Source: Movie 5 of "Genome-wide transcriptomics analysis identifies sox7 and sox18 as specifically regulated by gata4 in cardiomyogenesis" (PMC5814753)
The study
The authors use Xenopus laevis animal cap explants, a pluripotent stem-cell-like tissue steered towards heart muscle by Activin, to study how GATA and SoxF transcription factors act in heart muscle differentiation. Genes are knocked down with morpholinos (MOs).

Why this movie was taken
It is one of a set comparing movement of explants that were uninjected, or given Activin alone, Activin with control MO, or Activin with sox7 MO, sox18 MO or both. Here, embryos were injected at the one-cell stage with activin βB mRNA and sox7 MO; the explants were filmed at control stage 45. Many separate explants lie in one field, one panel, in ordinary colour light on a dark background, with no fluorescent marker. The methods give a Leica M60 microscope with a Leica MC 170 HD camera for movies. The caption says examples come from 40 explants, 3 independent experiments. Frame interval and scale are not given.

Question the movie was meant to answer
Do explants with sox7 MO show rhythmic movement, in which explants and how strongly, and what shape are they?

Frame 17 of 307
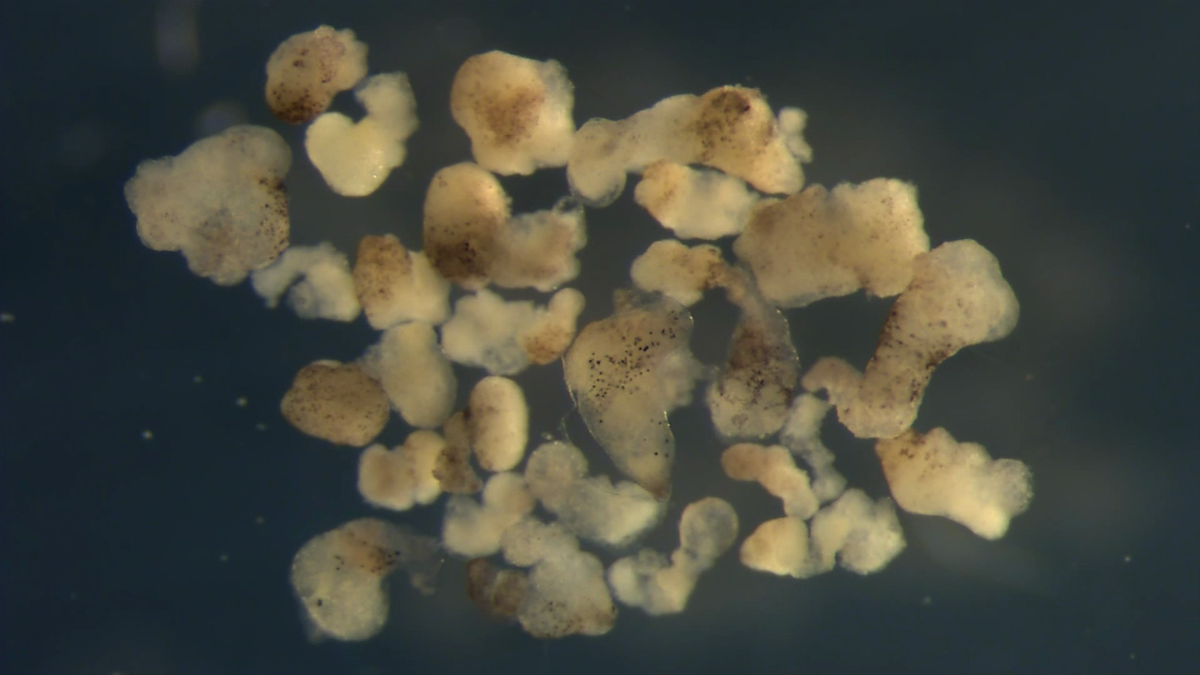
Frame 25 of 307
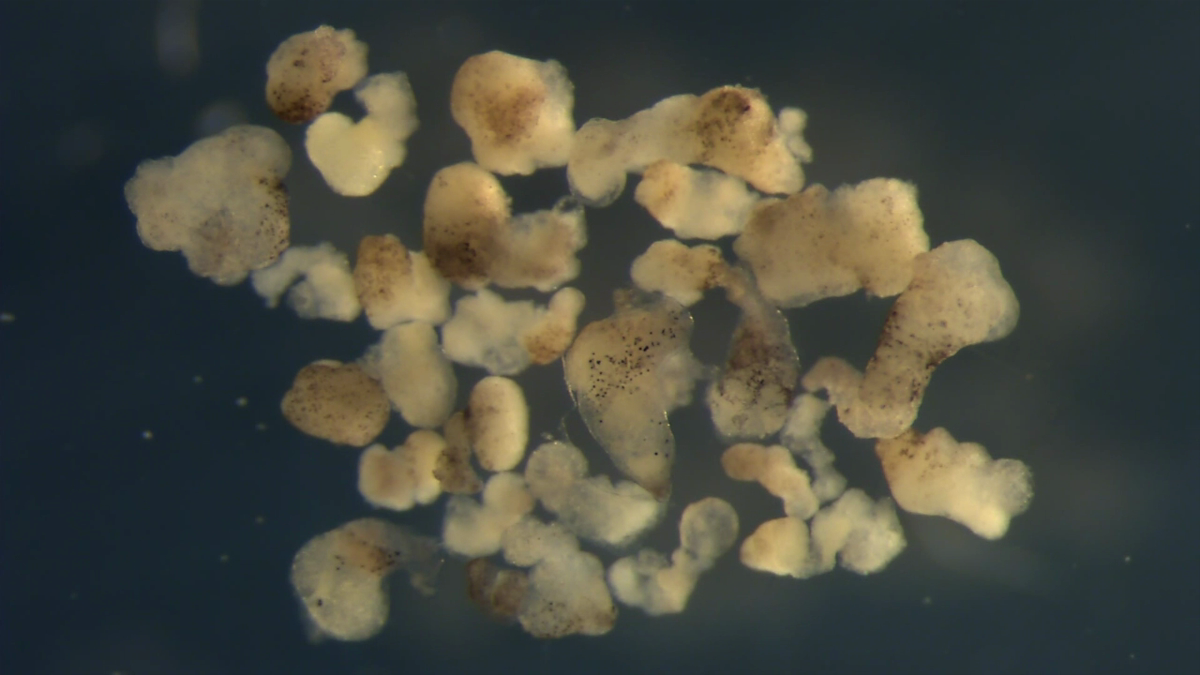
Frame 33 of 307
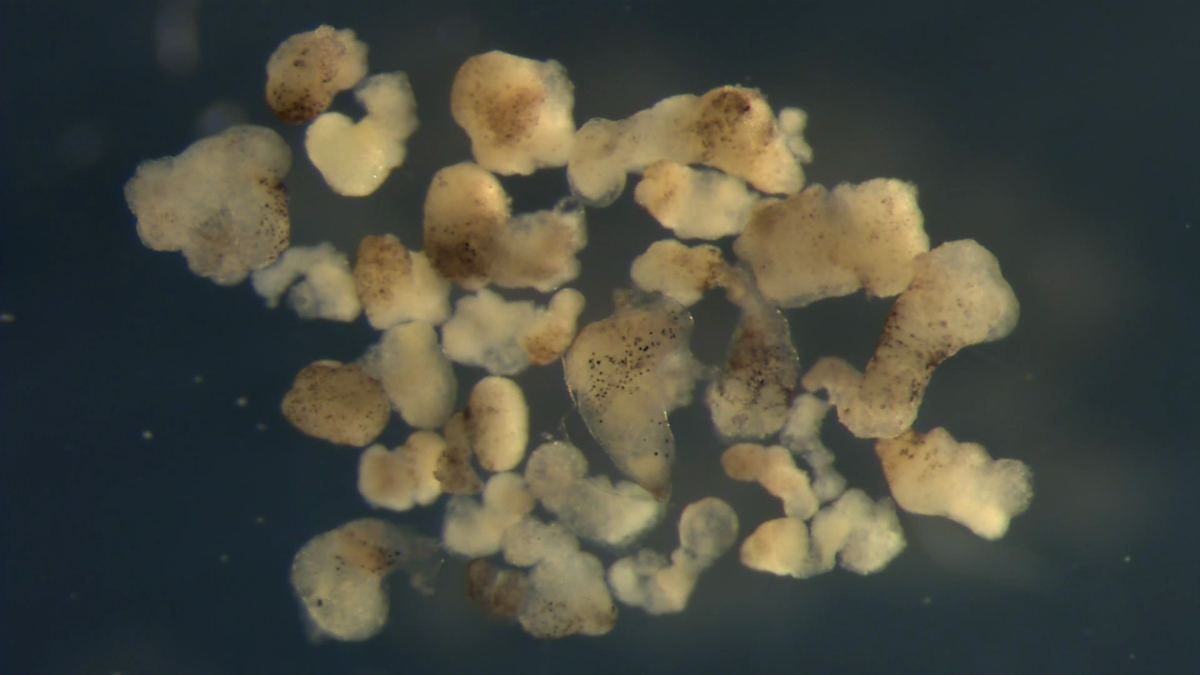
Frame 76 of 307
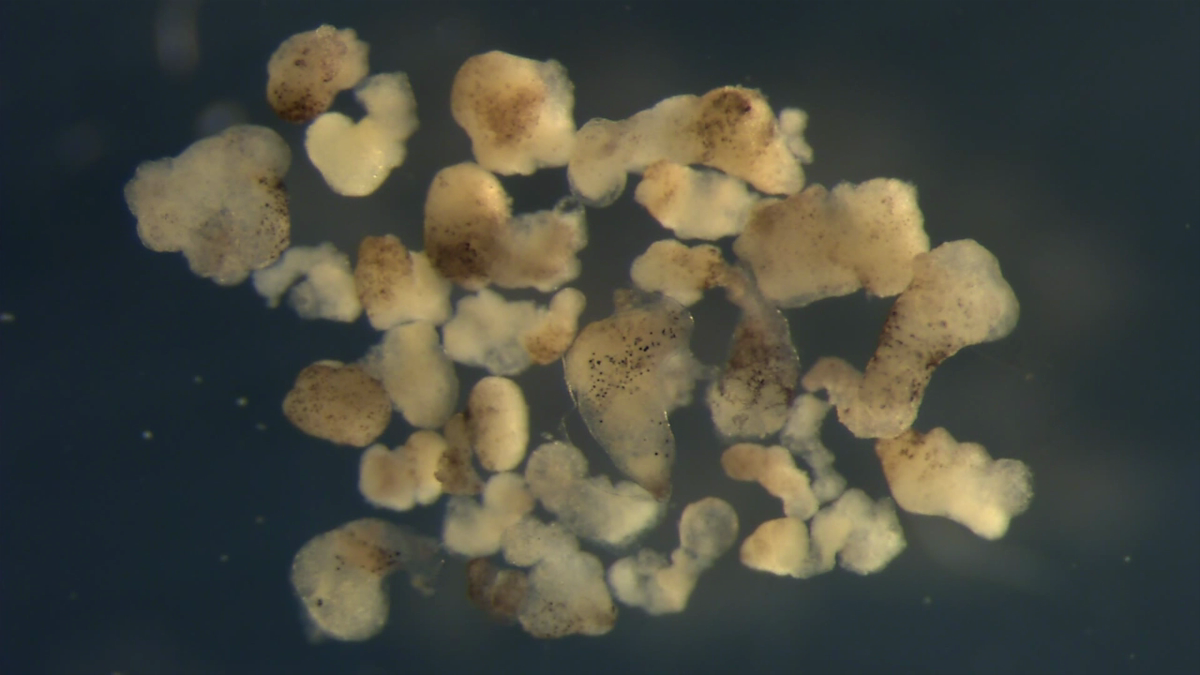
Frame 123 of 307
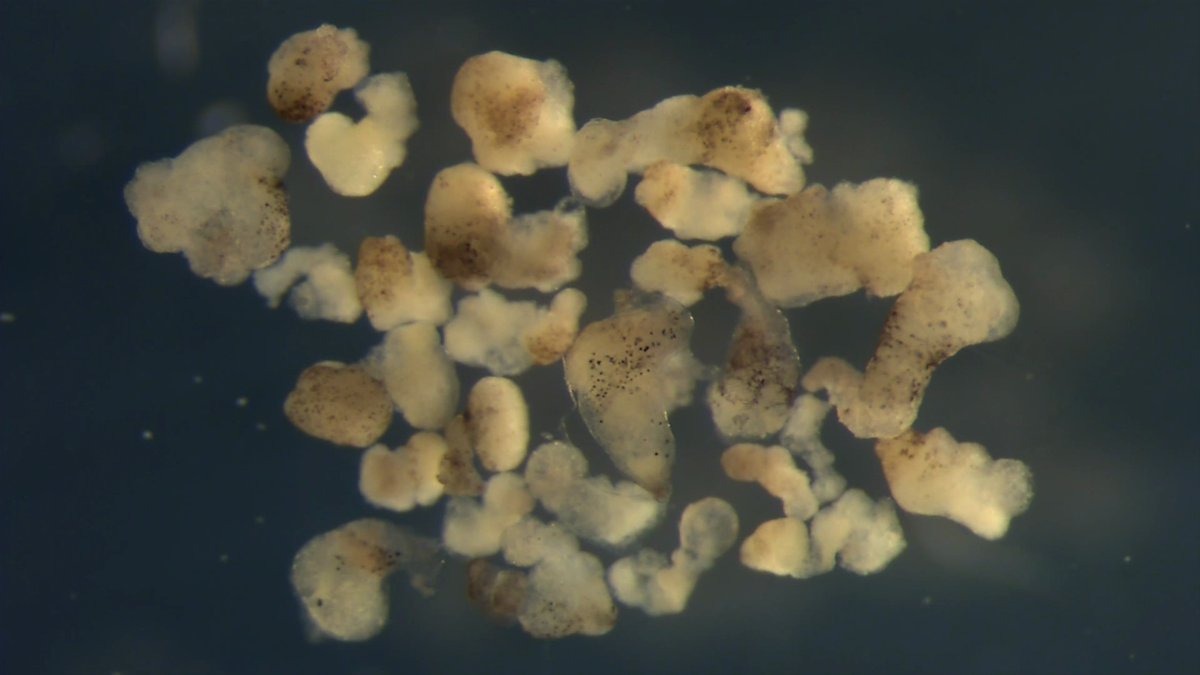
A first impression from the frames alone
Notch skips one corner beat in five, as in Wenckebach-type 5:4 conduction. The corner pulls steadily about every 31 frames, with peaks noted near 12, 104, 196 and 257. The notch follows it but misses the beats due near 114 and 267. The two failures are five corner cycles apart. After the first failure, four notch beats succeed, at about 143, 176, 206 and 237, and the fifth fails. The corner-to-notch delay lengthens across that run and is shorter after the second failure. The movie's opening run, which already has a delay of about ten frames before the first skip, fits the later part of the same cycle. Repetition makes this more than a random dropped beat and predicts when the next should fail. The skips and steady corner come from the tracked notes. That fatiguing conduction causes them is inference, and only one complete cycle is recorded.

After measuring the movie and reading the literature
Heart tissue patch drops beats, then answers faster
In one frog stem-cell-like explant that formed beating tissue, one patch beats steadily while a neighbouring patch follows 8 of its 10 beats, misses two that are five beats apart, and answers fastest right after each miss, as in a partly blocked heart.

What could not be tested comes first. Showing conduction block, or a stable 5:4 rule, needs voltage or calcium imaging, pacing, and more than one complete cycle. The movie has none of these. The one test of progressive lengthening that could be run came out weak.

Heart muscle grown from frog animal caps is not built as a heart, so how separate contractile patches in one explant follow each other is a fair question. One large blocky explant in this sox7-knockdown movie has two active patches on its upper edge, a corner and a small lobe at a notch.

The observation holds. The corner contracts ten times, every 30.6 frames. The notch follows 8 of 10, after 8 to 12.5 frames, and misses the beats after corner contractions 104 and 257, five cycles apart. During both gaps the corner moves and the notch does not; any twitch is below 3% of a normal beat. Other explants keep their own rhythms through the gaps.

Delays run 12.5, 11.0, 11.3, miss, 8.2, 9.7, 9.8, 10.2, miss, 7.9 frames. The notch answers fastest after 2 of 2 misses. Simulating a constant delay with the movie's held frames and noise never gave so large a gap in 150 runs per setting; by order alone the chance is 1 in 28. Both pauses are shorter than two corner cycles. A rest-dependent link predicts this, and a review treats a shorter first delay after the miss as the mark of Wenckebach-type block.

Other measurements go against the first reader. Slow lengthening is not established: in the complete run it is mostly one step, and half a frame of natural jitter gives it 3-6% of the time, the later creep about 30%. The opening run does not lengthen at all. Failed beats followed rests of 18.8 and 19.7 frames, yet beats after 19.3 and 19.5 succeeded, so no simple recovery threshold is visible. With two misses, prediction of the next is unsupported. Failure of contraction in an excited notch, a hidden common driver, or pull from the corner as trigger all remain open.

None of five other movies repeats it; an Activin-only explant has two rival rhythms and one lost beat. One explant allows no statement about sox7.

The paper scores beating or not and shows marker expression, with no rhythm between patches. Grouped beating was shown in a frog heart in 1873, and intermittent block in paced stem-cell heart sheets. What is left as new is one spontaneous, unreported case in an animal-cap explant. Minutes of filming with calcium or voltage imaging of both patches would decide it.

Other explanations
1. Contraction failure in an excited notch (calcium release or contractile recovery, faster contraction after rest): about 25%. Also predicts a short delay after a pause; motion cannot tell it apart. 2. Notch with its own clock near the same period, or a hidden site driving both with exit block into the notch: about 12%. A hidden common driver is not excluded. A free oscillator of another period is disfavoured: notch intervals are one or nearly two corner periods and delays stay within 8-12.5 frames; in Movie 3 neighbouring tissue with periods near 53 and 36 frames shows even intervals and wandering delay. 3. Random dropped beats, five apart by coincidence, with rest-dependent speed after each: about 7%; it fits the flat delays and the overlapping rests. 4. Image or video artefact: about 1%. Other explants keep their own rhythms through both gaps; held frames, about 1 in 12, are spread over the whole file and were simulated; drift is under 1.5 px. Stretch by the corner as the trigger of the notch is not excluded under any of these.

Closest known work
Nearest: PMC11604727 (opened) reports that Luciani in 1873 first showed grouped beating in an isolated frog heart, later called Wenckebach periodicity; same behaviour and a frog, but a heart, not an explant grown from animal caps. PMC11390567 (opened at passages): patients with atypical type I block, constant delay before the miss and a shorter first delay after it; same delay form as seen here. PMC6610482 (opened at passages): human stem-cell-derived heart-cell sheets with a narrow isthmus show delay, intermittent and 2:1 block; same kind of block, but paced and optically mapped, and no Wenckebach cycle in the passages read. PMC6864514 (searched by words) and PMC3596330 (opened at passages): no match. PMC5814753, the source: no mention. Older work on paced chick heart-cell aggregates is recalled only; the search did not return it. Left as new: spontaneous grouped misses with a rest-shortened delay, in 1 Xenopus animal-cap explant.

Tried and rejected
Steady lengthening before each miss: not established. Fixed recovery threshold: not supported, rests overlap. Small corner bump near frame 25 as a second corner beat: the corner shifts vertically with each notch beat, so it is passive pull. Partial notch twitch at the missed beats: none found; a small hump near frame 116 in a first quadratic fit came from the fit catching the next beat and was gone with a cleaner window. Held frames or a field-wide disturbance as cause: rejected. Second example in Movie 3: patch beats near 67, 164, 215, 265, one missing near 116 just after the other patch's beat at 109; two rival rhythms, not a steady driver with block. Movie 2 (uninjected) moves in bulk, seen on the motion map only; Movie 7 traces are drift; the clear beating regions in Movies 4 and 6 have no missed beats. Rate in seconds: frame interval not given, so not converted.

